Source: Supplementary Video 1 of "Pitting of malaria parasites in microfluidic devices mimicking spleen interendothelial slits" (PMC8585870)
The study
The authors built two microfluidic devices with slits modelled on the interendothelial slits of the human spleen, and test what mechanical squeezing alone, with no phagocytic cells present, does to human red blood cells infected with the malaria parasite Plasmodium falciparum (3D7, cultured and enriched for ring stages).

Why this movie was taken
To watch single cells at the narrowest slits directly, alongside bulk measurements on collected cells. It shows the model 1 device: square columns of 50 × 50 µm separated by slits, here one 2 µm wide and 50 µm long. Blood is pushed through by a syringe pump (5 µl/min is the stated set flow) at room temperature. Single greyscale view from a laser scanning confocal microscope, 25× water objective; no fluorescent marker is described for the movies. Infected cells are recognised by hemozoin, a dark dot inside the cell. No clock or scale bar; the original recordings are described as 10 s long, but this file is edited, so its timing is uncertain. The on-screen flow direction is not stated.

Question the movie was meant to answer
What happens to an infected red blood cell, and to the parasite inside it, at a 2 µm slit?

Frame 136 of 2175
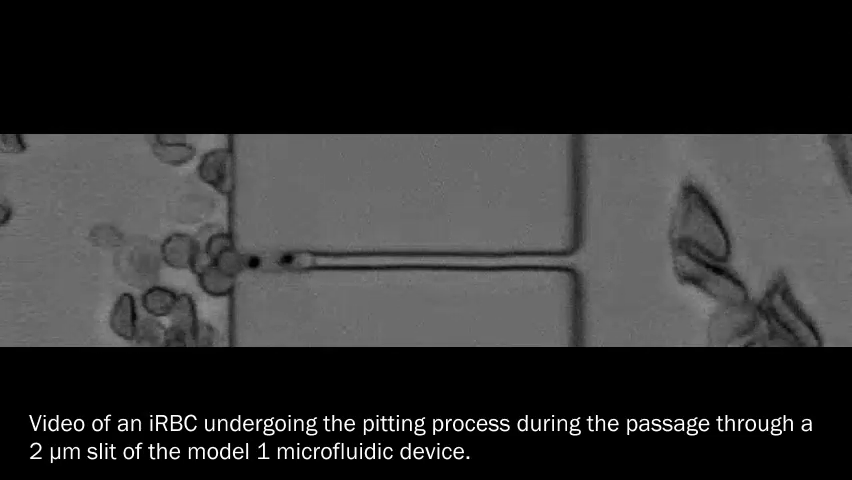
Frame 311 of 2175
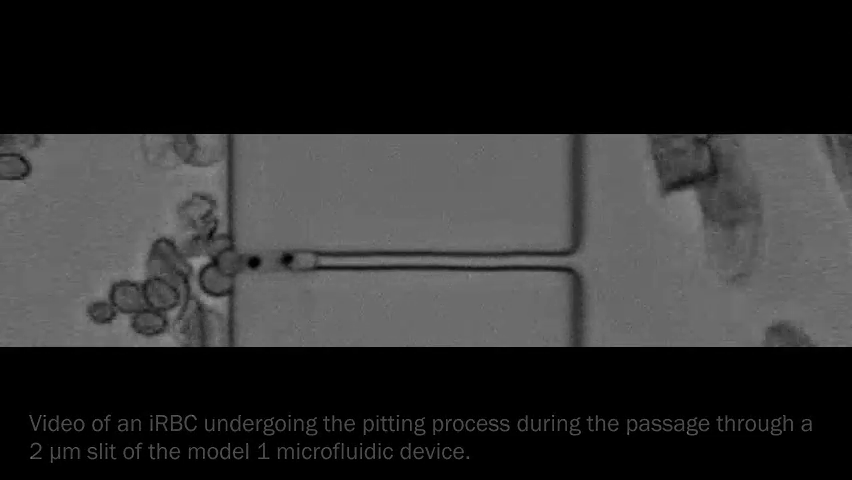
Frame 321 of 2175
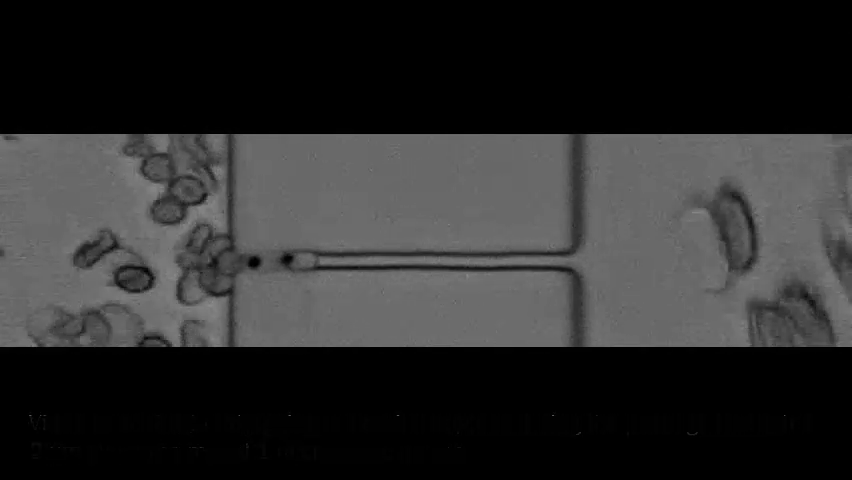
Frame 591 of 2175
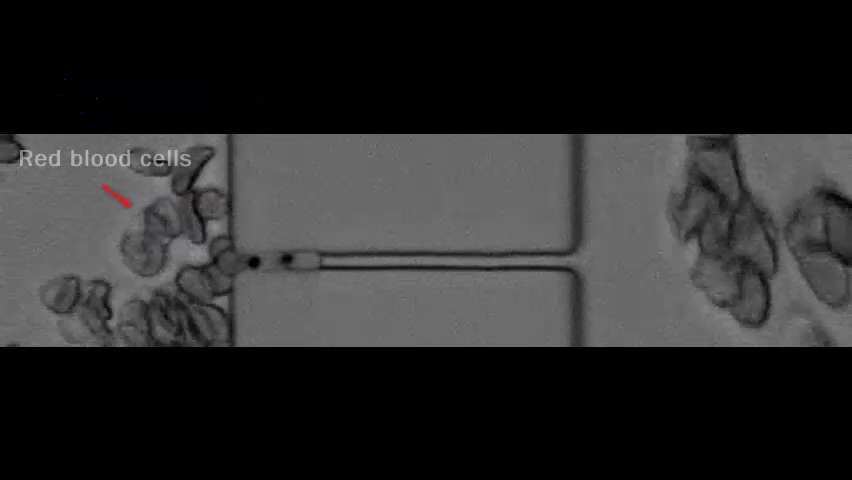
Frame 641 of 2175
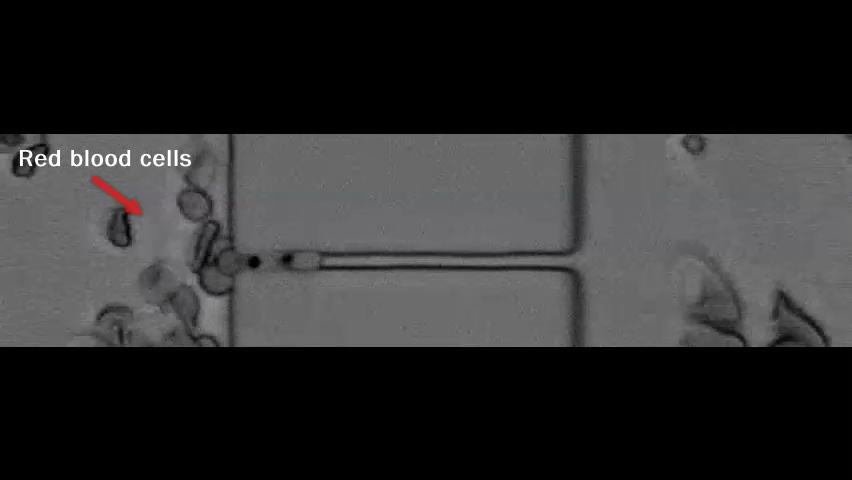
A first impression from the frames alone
The host tip follows a three-phase creep curve that ends in rupture. The tip positions in the notes give about 1.3 µm of advance by frame 591, only about 0.6 µm more by 1381, then about 0.7 µm more before the break at 1629-1633. The mean rates are roughly 0.0025, 0.0007 and 0.003 µm per frame: decelerating, nearly arrested, then accelerating. The hemozoin dots stay fixed throughout. In materials, creep that re-accelerates before failure points to progressive weakening of a load-bearing element. Here that could be a thinning membrane neck or loss of spectrin-membrane attachment (inference). Pitting may therefore have a slow damage or necking clock, not just a pressure threshold. A gradual rise in driving pressure, or release of front friction, could give the same curve.

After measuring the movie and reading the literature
Cell front darkens during its stall before release
In one malaria-infected red cell stuck in a 2 µm slit, the front part lengthened, nearly stalled while it grew steadily darker and broader, then slid forward faster and broke away from its parasite.

A red cell carrying two hemozoin dots is wedged in a 2 µm slit, with a lobe of host cell ahead of the front dot. The first reader saw the tip of the lobe advance, stall, advance again and break off, and read this as creep ending in failure.

The tip curve is real in this one cell. It moves at 15.7 px per 1000 frames until about frame 680, 4.0 until about 1460, and 20.2 until release at 1629-1633; a wall-based tracker agrees. Drift, brightness and frame repetition do not explain it. The first phase is near constant speed and the middle one slow rather than stopped.

The creep reading is less secure, because the tip is only one dimension of the lobe. During the stall the lobe broadens against the walls and darkens as fast as before (7.9 against 6.7 in a fixed window), while empty slit and solid wall stay flat. The darkening then slows as the lobe starts to slide. The stall is therefore a time of change in shape or content.

What fills the lobe is not known. My first idea was that host cytoplasm seeps past the wedged parasites. A direct test went against it: the rear of the cell did not become paler, and its rim moved in by only about 2 px. A change in lobe height or orientation would serve as well. That the lobe seals the slit and is then pushed like a plug is inference.

Neck weakening is not excluded. A notch forms behind the lobe, mostly during the stall, and does not visibly narrow later, but it is near the resolution limit and some neck yielding must end any detachment. Upstream flow did not rise before release; pressure across this slit was not measured, and cells covered the mouth in the last frames.

Video 2 shares only the ending: almost no movement for about 1100 frames, a run-up over roughly 35, then release, without darkening. Late acceleration is seen in 2 of 2 cells, the three-phase curve and the darkening in 1 of 2.

The paper shows this event as four stills without a time course and measures pitting in bulk. A simulation already has the inclusion held and a lipid tail that breaks. The measured time course is what remains new in the searches made. The useful test is calibrated absorbance with lobe height, in many cells at set pressures.

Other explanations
1. Progressive weakening of a neck or spectrin attachment sets the timing: about 28%. FOR: re-acceleration before separation in 2 of 2 cells, dot anchored, near block motion; a notch does form during the stall. AGAINST: the notch does not visibly narrow in the accelerating phase, though this is near the resolution limit; the stall is not mechanically quiet. Neck yielding must occur at the end in either account.
2. Rising driving pressure: about 9%. Upstream cell displacement per kept step is 62, 63, 59, 67, 65, 60 px (sem about 2) through successive epochs; 50% of consecutive pairs fall in band against 7% of mismatched pairs. Lane flow did not rise; pressure across this slit was not measured.
3. Push from cells at the mouth: about 9%. Cells cover the mouth at 1617-1629 and upstream lobes rearrange near release in Video 2. Against a sustained effect: rho 0.25, p 0.16; after frame 800 rho -0.11, p 0.67. The final trigger stays open.
4. Loss of front friction: about 3%, not testable here.
5. Drift or editing: about 1%.

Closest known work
PMC8584971 (opened) is the nearest. Simulation of a cell with a rigid inclusion in a slit. Same: inclusion held, body passes, a lipid-only tail is drawn out and eventually breaks. Differs: short slit, one pressure, no stall, darkening or break-time curve in the passage read. What is left as new is only the measured time course in one cell: advance, stall with darkening, slide, release.
PMC8585870 (source, opened): same event, kinetics not measured.
PMC10673488 (opening only): transit time of a viscous droplet through a slit; no inclusion.
PMC2963217 and PMC9963977, openings only: retention of infected or sickle cells; no pitting kinetics shown there.
PMC8228733 (opening only): tethering and vesiculation of adherent red cells.
PMC10622898 could not be opened.

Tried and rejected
Rear-to-front transfer of cytoplasm, my first mechanism, is no longer claimed: the rear did not pale. Its slight rim shift is too small and too close to a neighbouring cell to use.
Flow speed from cell elongation was too noisy; a first displacement estimate mixed in false matches and was replaced by a banded one with mismatched controls.
Late-acceleration fits had degenerate parameters, so no failure law is claimed.
The wide-window front-dot shift before release was not seen in a tight window.
Body length in mid-movie depends on threshold (24 px in a check), so block motion rests on the before-and-after length.
Summed absorbance speeds up in the last phase (3.75) while the fixed window slows (4.4 against 7.9); the first partly reflects tip advance, so neither is taken as a pure content measure.
Video 2 body absorbance has no trend (0.14-0.17).

